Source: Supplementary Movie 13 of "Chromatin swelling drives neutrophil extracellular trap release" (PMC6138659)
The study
The authors isolate neutrophils from the blood of healthy human donors, stimulate them to undergo NETosis, the process by which neutrophils can release their own DNA, and follow single cells in real time with fluorescence and atomic force microscopy.

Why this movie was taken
It is a close-up of one example cell from a larger live confocal recording (Supplementary Movie 1), used to look at the form of the chromatin over time. Cells were stimulated with 100 nM PMA. In the source recording chromatin was stained with Hoechst 33342 and the membrane with PKH26; this crop is a single greyscale panel that appears to show only the Hoechst (chromatin) channel, though the caption does not say so. The printed clock runs from 34 min to 3 h 12 min, presumably counted from stimulation, at 2 min per frame. Objective 60x; scale bar 2 µm.

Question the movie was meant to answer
How do the shape, area and brightness distribution of the chromatin in a single stimulated neutrophil change over time, if at all?

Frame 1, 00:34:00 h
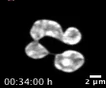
The nucleus of a human neutrophil is still segmented 34 minutes into PMA stimulation, with its chromatin packed into four lobes about 3 to 5 µm across. A broad curved lobe joins a small round one through a wide neck, and a hair-thin chromatin bridge still tethers two of the others. From other work, this segmentation lets neutrophils squeeze through tissue, helped by a lamina poor in lamin A/C, and most of their chromatin is silent heterochromatin.

Within each lobe, Hoechst marks dense patches along the rim and an occasional internal clump, with paler, looser chromatin between them. This is the usual arrangement of heterochromatin anchored at the nuclear envelope. The sharp lobe edges and the dark space around them suggest that the envelope still confines the DNA, although it is not labelled here.

PMA activates protein kinase C directly, and in other studies this drives NADPH oxidase to make reactive oxygen species. Granule proteases such as neutrophil elastase, together with histone citrullination by PAD4, are then thought to loosen the chromatin. That signalling may already be under way, but this cell shows no clear decondensation yet. The movie tests whether the lobes and their dense domains persist, or whether the chromatin loosens and spreads.

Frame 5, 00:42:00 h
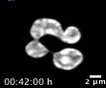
The neutrophil's chromatin stays condensed and segmented through these eight minutes. All four lobes keep their size and sharp edges, and individual heterochromatin domains can be recognised throughout, including the round clump inside the lobe at the bridged end and the dense rim around the small round lobe. Chromatin that was swelling or mixing freely would blur these domains and fill the pale gaps between them, so any loosening must still be below what Hoechst can show here.

The lobes do shift slightly against one another: the bridged lobe moves closer to the small round one, then partly back, while its thin chromatin thread remains. Flexible connections probably let the lobes be jostled by the cytoskeleton or by small movements of the cell, without their internal chromatin rearranging. PMA signalling is probably advancing during this lag, as other studies suggest, but it has not visibly changed how the DNA is packed.

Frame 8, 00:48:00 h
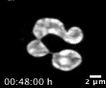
The neutrophil is still in the lag before any visible decondensation: its lobes move as intact bodies while the chromatin inside them stays packed. After little motion at first, the bridged lobe slides a few tenths of a micrometre toward its tethered neighbour. The broad curved lobe and small round lobe then shift together in the opposite direction. The chromatin thread shortens and looks slightly stronger, perhaps because it slackens or lies more fully in the confocal plane.

Because the lobes shift relative to one another, movement of the whole cell or stage alone cannot explain this. Cytoskeletal forces probably push or pull on the flexibly linked nucleus, though actin and microtubules are not labelled. Swelling chromatin is an unlikely driver, since the lobes have not enlarged and the same dense rims, internal clump and pale gaps travel with them. At 48 minutes, the heterochromatin domains and probably the envelope around them still hold.

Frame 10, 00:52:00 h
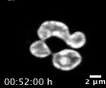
The neutrophil gathers its nucleus into a tighter ring while the chromatin stays packed. The bridged lobe hardly moves as the other three close in on it. The broad curved lobe and the small round lobe each travel roughly 0.9 µm over the four minutes, and the tethered neighbour about half as far. The central space narrows, the chromatin thread shortens until its two lobes almost touch, and the small round lobe nearly reaches the bridged lobe.

Because the lobes approach one another without enlarging, the flexible linkers are probably folding under cytoskeletal forces. Cell rounding is not a likely cause yet: the membrane label in the source recording shows this cell still spread over roughly 330 µm², with no loss of footprint. The internal clump dims slightly and the broad lobe's pale interior darkens, while the dense rims remain sharp. A slight tilt through the confocal plane could explain this, so it is not yet convincing evidence of decondensation.

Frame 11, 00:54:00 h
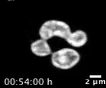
The neutrophil keeps folding its flexible nucleus, but the lobes now slide past one another more than they draw together. The broad curved lobe, the small round lobe and the tethered neighbour all shift about 0.3 to 0.4 µm one way, while the bridged lobe moves about 0.2 µm the opposite way along the ring. This brings the bridged lobe almost against its tethered neighbour, leaving only a stub of the thread, and reopens its gap to the small round lobe slightly. Opposing movements like these suggest uneven cytoskeletal forces rather than whole-cell drift.

The lobes have not enlarged, so the chromatin is not swelling measurably. Inside the bridged lobe, though, the clump looks broader and softer and joins the nearby rim, and some pale gaps partly fill in. The tethered lobe's texture also evens out. This could be the first loosening of heterochromatin, but a small change of focal plane or tilt would look the same, and the dense rims still hold.

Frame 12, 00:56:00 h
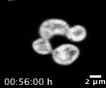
The neutrophil's nucleus keeps folding and its lobes evolve toward a more even texture, but without swelling. In the bridged lobe the clump spreads and merges with chromatin reaching the rim, shrinking the pale gaps to a few pockets. The small round lobe's rim becomes a more even ring, and the dense patch on the broad lobe's inner side fades into its surroundings. Early heterochromatin loosening, perhaps through histone citrullination or proteolysis, could do this. However, the chromatin's projected area has shrunk from about 50 µm² at 0:34 to 44 µm² while its mean Hoechst signal holds steady. Lobes that round up and thicken would also blend their domains in the optical section, so loosening remains unproven.

All lobes shift broadly the same way, so some of this is probably whole-cell drift. However, the bridged lobe moves about 0.7 µm and the small round lobe about 0.9 µm, against roughly 0.3 µm for the broad lobe. The central space therefore narrows and the small lobe pivots on its neck, as uneven cytoskeletal forces could produce.

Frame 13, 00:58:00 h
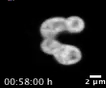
The neutrophil's nucleus is losing its segmentation as its lobes press into one another. The tethered lobe moves about 1.2 µm against the bridged lobe, and the stub of thread gives way to a junction roughly 2 µm wide. The necks on either side of the broad lobe also look wider and shallower. The small round lobe swings about 1.5 µm away from the bridged lobe, opening the ring into a C.

The bright rims and clumps dim toward the level of their surroundings, and most pale gaps shrink, though both end lobes keep one. The projected chromatin area edges down again, to about 42 µm², and the mean Hoechst signal falls only about 5%. Chromatin is therefore not yet expanding; heterochromatin may be loosening locally, but thicker or overlapping lobes and slight defocus would look the same. The membrane label in the source recording shows the spread cell starting to pull in its edge and leave small membrane droplets behind, so early retraction may help push the lobes together. The nuclear envelope is unlabelled, so true fusion of lobes cannot be judged.

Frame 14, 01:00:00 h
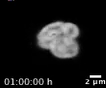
The neutrophil's nucleus collapses from an open C into a compact, nearly continuous mass within two minutes. The small round lobe and the bridged lobe each travel about 1 µm, closing the opening seen at 58 minutes, and chromatin now occupies the former central space. The projected chromatin area falls to about 37 µm², from 42 µm² two minutes earlier and 50 µm² at the start, so the nucleus is compacting rather than swelling.

The cell is retracting at the same time: the membrane label in the source recording shows its footprint shrinking from about 330 to 290 µm². Rounding probably helps gather the lobes. In neutrophils meeting Candida, actin dynamics stop and the cells round up just before nuclear decondensation (PMC4471680).

Segmentation survives only as notches beside the small round and tethered lobes. True merging would require envelopes to fuse or break, whereas lobes overlapping in the optical section would look similar. Hoechst signal dims by about a tenth and evens out again, but overlap and focus can explain much of that. Pale pockets persist in three lobes and the outer edge is defined, so the chromatin is still unmixed and probably confined.

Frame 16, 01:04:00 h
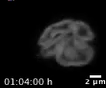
The neutrophil's chromatin now swells, the first clear enlargement in this movie. By 1:02 the nucleus is a smooth, compact body of about 34 µm². By 1:04 the chromatin spans about 10 by 8 µm and covers 63 µm², nearly twice the area, while its mean Hoechst signal falls by almost half. The total signal in the section is unchanged across that step, so the same DNA has spread through about twice the space; bleaching cannot explain the drop. Histone modification and proteolysis have probably weakened the contacts holding chromatin together, letting it expand as a hydrated polymer.

Such an abrupt jump suggests the nuclear envelope gave way. In fixed cells of this study lamin B1 ruptures at about 42 µm² of chromatin, a size crossed here, and in PMA-treated neutrophil-like cells lamin B breaks down by about 60 minutes (PMC8899566). The envelope is not labelled, so this is inference. The plasma membrane holds: in the source recording the cell rounds up from about 290 to 150 µm² within these four minutes and forms a closed ring around the chromatin, leaving membrane droplets outside.

Pale pockets widen between ribbons, rims and a round clump, and the notches reopen. The pattern resembles an enlarged version of that at 1:00, so the domains stretched rather than mixed.

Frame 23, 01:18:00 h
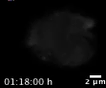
The neutrophil's chromatin loses its inner domains inside a shrinking cell, then bursts out through the plasma membrane. From 1:04 to 1:10 the pale pockets fill while rims, ribbons and the round clump fade, so the stretched heterochromatin really does even out. Chromatin area peaks near 75 µm² at 1:08, then falls to about 63 µm² by 1:16. Over the same time the closed membrane ring in the source recording tightens from about 150 to 85 µm². The rounding cell is therefore squeezing swollen chromatin that nearly fills it; the notch is where a membrane fold still indents the mass.

Between 1:16 and 1:18 the membrane disappears from the side away from the notch and the cell becomes an open cup. Chromatin advances nearly 2 µm through the gap, its area jumps to about 90 µm², and Hoechst signal falls by half. This is release of DNA from the cell, visible as the start of an extracellular trap. Pressure from swollen chromatin against a weakened cortex probably opened it, as proposed for other PMA-treated neutrophils (PMC10418979). Neighbouring cells neither dim abruptly nor blur at this moment, so a stage focus jump is not the cause.

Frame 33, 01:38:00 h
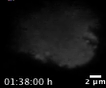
The neutrophil's released chromatin keeps spreading, now gradually, out of the opened cell. From 1:18 to 1:38 it grows from about 12 by 10 to 14 by 11 µm, and its area from 90 to 112 µm². Part of it lies beyond the outline the cell had at 1:16, and that extracellular share grows slowly. With the plasma membrane open, loosened chromatin can swell passively into the medium as a hydrated polymer.

Expansion is lopsided: chromatin advances about 2 µm on the open side, fading into a diffuse fringe, while the rounded margin below the notch barely moves and stays sharp. The membrane label in the source recording persists there as a cup, so the remaining plasma membrane holds the chromatin back. A dark slit and a few small clumps persist along this cup.

Hoechst signal rebounds: the section's total more than doubles by 1:32, and a dim round region beside the notch fills by 1:28. Neighbouring cells show no such rebound, so a change in stage focus is unlikely. The opened cell has probably settled or sagged, bringing more of its DNA into the optical section.

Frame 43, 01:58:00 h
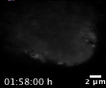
The neutrophil's chromatin keeps thinning and flowing slowly outward through the opening, with no second sudden step. Its area grows from about 112 to 130 µm² as the faint fringe creeps 1 to 2 µm farther on the open side. In the source recording the share of chromatin signal lying outside the former cell outline rises from about 17% to 25%. The rounded margin stays within a few tenths of a micrometre of its old position, where the membrane cup remains.

Hoechst signal falls by about 30% both in the centre and along the rounded margin, but much less in the chromatin on the open side and beside the notch, and it rises at the outermost fringe. DNA leaving the cup for the space outside would do this, with bleaching adding a general loss. The notch largely fills and its slit narrows, as expanding chromatin would do. A few specks persist almost in place along the cup and stand out more; they are probably compact chromatin remnants held at the membrane.

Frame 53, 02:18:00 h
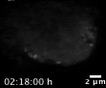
The neutrophil's released chromatin has almost stopped expanding at its traceable edges and grows fainter and more even. The rounded margin loses about a quarter of its Hoechst signal while the centre hardly changes, so the contrast between them disappears. Loosened chromatin may be approaching an even density across the open cup, though a focal shift could also dim the margin.

The diffuse fringe on the open side has reached the edge of this crop and fades into patchy background, so how far extracellular chromatin spreads there cannot be judged. About a quarter of the chromatin signal in the source recording still lies outside the former cell outline. Marginal clumps keep their order and most creep the same way by up to 0.4 µm. Neighbouring cells and debris shift about 0.2 µm in that direction, so much of this is shared drift; what is left brings the ends of the clump row together by a few tenths of a micrometre, suggesting that the cup narrows slightly. The remnants are therefore probably tethered to the membrane or a chromatin gel rather than diffusing freely. Above the notch the chromatin turns more granular, and the slit persists.

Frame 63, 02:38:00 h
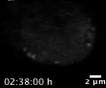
The neutrophil's chromatin remains a thin mass in and around the open membrane cup, with no new burst in these 20 minutes. Its traceable area shrinks from about 113 to 97 µm² as the dilute outer part sinks below detection. The diffuse Hoechst signal fades gradually, by about half along the rounded margin, while the marginal clumps remain compact and stand out more. Bleaching alone should dim both by the same fraction, so the diffuse chromatin is probably still dispersing through the opening or leaving the optical section.

All the marginal clumps creep the same way, away from the notch side, by about 0.2 to 0.5 µm, and the rounded margin moves with them. Neighbouring cells and a piece of debris in the source recording shift by a similar 0.2 to 0.4 µm, so this is mainly drift of the whole field. Their order and the dark slit persist, as expected of remnants fixed to the cup.

Above the notch, the bright patch breaks into separate specks around 2:28, and another speck becomes visible farther along the margin by 2:38. These are probably condensed remnants, emerging as the surrounding haze thins.

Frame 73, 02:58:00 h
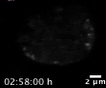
The opened neutrophil's diffuse chromatin keeps thinning, now unevenly, while compact remnants persist along its membrane cup. The Hoechst haze roughly halves, leaving faint patches and wisps, some of them outside the former cell outline on the open side, and the rounded margin below the notch is reduced to a thin trace. Clumps near the notch hold their brightness or sharpen, and a smaller one emerges beside the brightest, whereas some on the far side dim. Bleaching alone should not spare some clumps, so loosened DNA is probably dispersing into the medium or leaving the optical section.

Most clumps creep by about 0.2 to 0.3 µm, those near the notch farthest and the most distant hardly at all. Neighbouring cells and debris shift 0.1 to 0.3 µm the same way, so most of this is field drift. The clump row still shortens by about 0.3 µm, which leaves room for slight narrowing of the cup. The clumps keep their order and coincide with the remaining membrane in the source recording, so they are probably tethered to it.

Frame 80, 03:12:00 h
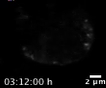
The opened neutrophil has nearly emptied this optical section of loosened chromatin, leaving compact remnants strung along its membrane cup. The interior Hoechst haze halves again to near background while the clumps change far less. Bleaching alone should not do that, so diffuse DNA has probably spread into the medium or left the section.

On the open side, where the source recording shows no membrane, faint wisps change shape and place by micrometres between two-minute frames, and one lies well outside the former cell outline at 3:12. Free chromatin strands anchored loosely and drifting in fluid would behave this way, as expected of an extracellular trap. The wisps barely exceed background, so how much DNA they carry is uncertain.

The clumps keep their order on the remaining membrane and are probably still anchored there. Most creep by 0.2 µm or less in the same direction, away from the notch side, about as far as neighbouring cells and debris, so this is mainly field drift.

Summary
A neutrophil packs its DNA into lobes confined by a nuclear envelope. In other studies, PMA drives oxidant production, and proteases and histone citrullination then loosen the chromatin. Here the nucleus kept four lobes with dense peripheral heterochromatin from 0:34, although the lobes moved increasingly from 0:48. The open ring folded into a compact mass by 1:00, and the projected area shrank from about 50 to 34 µm² by 1:02 as the spread cell began to round up. Swelling came abruptly between 1:02 and 1:04: area nearly doubled and mean Hoechst signal almost halved with no loss of total signal, probably because the nuclear envelope gave way. Rims, ribbons and a clump survived the jump but faded by 1:10. The source recording's membrane label shows a closed ring tightening around the chromatin until 1:16. By 1:18 that membrane had opened on one side and chromatin spilled out. The released DNA spread and thinned for the rest of the movie, leaving compact remnants on a persistent membrane cup and drifting wisps outside it by 3:12.

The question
The movie clearly shows that chromatin shape, area and brightness distribution all change. Shape goes from segmented (0:34, 0:54) to compact (1:00), then to a rounded swollen mass inside the cell (1:04 to 1:16) and a lopsided released cloud (1:18 onward). Area falls from about 50 to 34 µm² by 1:02, rises to 63 µm² at 1:04 and 75 µm² at 1:08, dips to about 63 µm² at 1:16, then reaches about 90 µm² at 1:18, 112 µm² at 1:38 and roughly 130 µm² at 1:58. Brightness changes from sharp domains to an even haze, then to isolated clumps (3:12). The crop alone does not show release; the membrane channel of its source recording does. The final area is uncertain, because the late fringe fades and leaves the crop, and the moment of envelope rupture is inferred because lamin is unlabelled. This is one cell; its five neighbours in the source recording also swell, round up and release DNA, at different times, but none is unstimulated.

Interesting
Folding and cell rounding came before and during swelling. Lobes shifted from 0:48 while the cell was still spread over about 330 µm², then the footprint fell to roughly 150 µm² between 0:58 and 1:04 as the nucleus closed up and swelled. I am confident of the order, but not of the cause. Actin and tubulin imaging in z-stacks, with latrunculin or nocodazole, would test it.

Chromatin was squeezed before it escaped. After 1:08 its area fell while the membrane ring tightened, and release followed within about 10 minutes. This fits pressure building against a weakened cortex, though one optical section cannot measure volume. Membrane tension measurements, z-stacks and osmotic shifts would test whether swelling pressure opens the cell. Domains visible at 1:04 faded by 1:10, so expansion and loss of heterochromatin pattern may also be separate steps.

Compact Hoechst-positive remnants kept their order on the membrane cup until 3:12 while the haze faded, and neighbouring cells also show such clumps after release. They may be resistant chromatin tethered to membrane or cortex, but trapped fragments are possible. I am confident that they persist, but unsure what they are. Histone labels, H3K9me3 staining, DNase treatment and z-stacks would identify them.

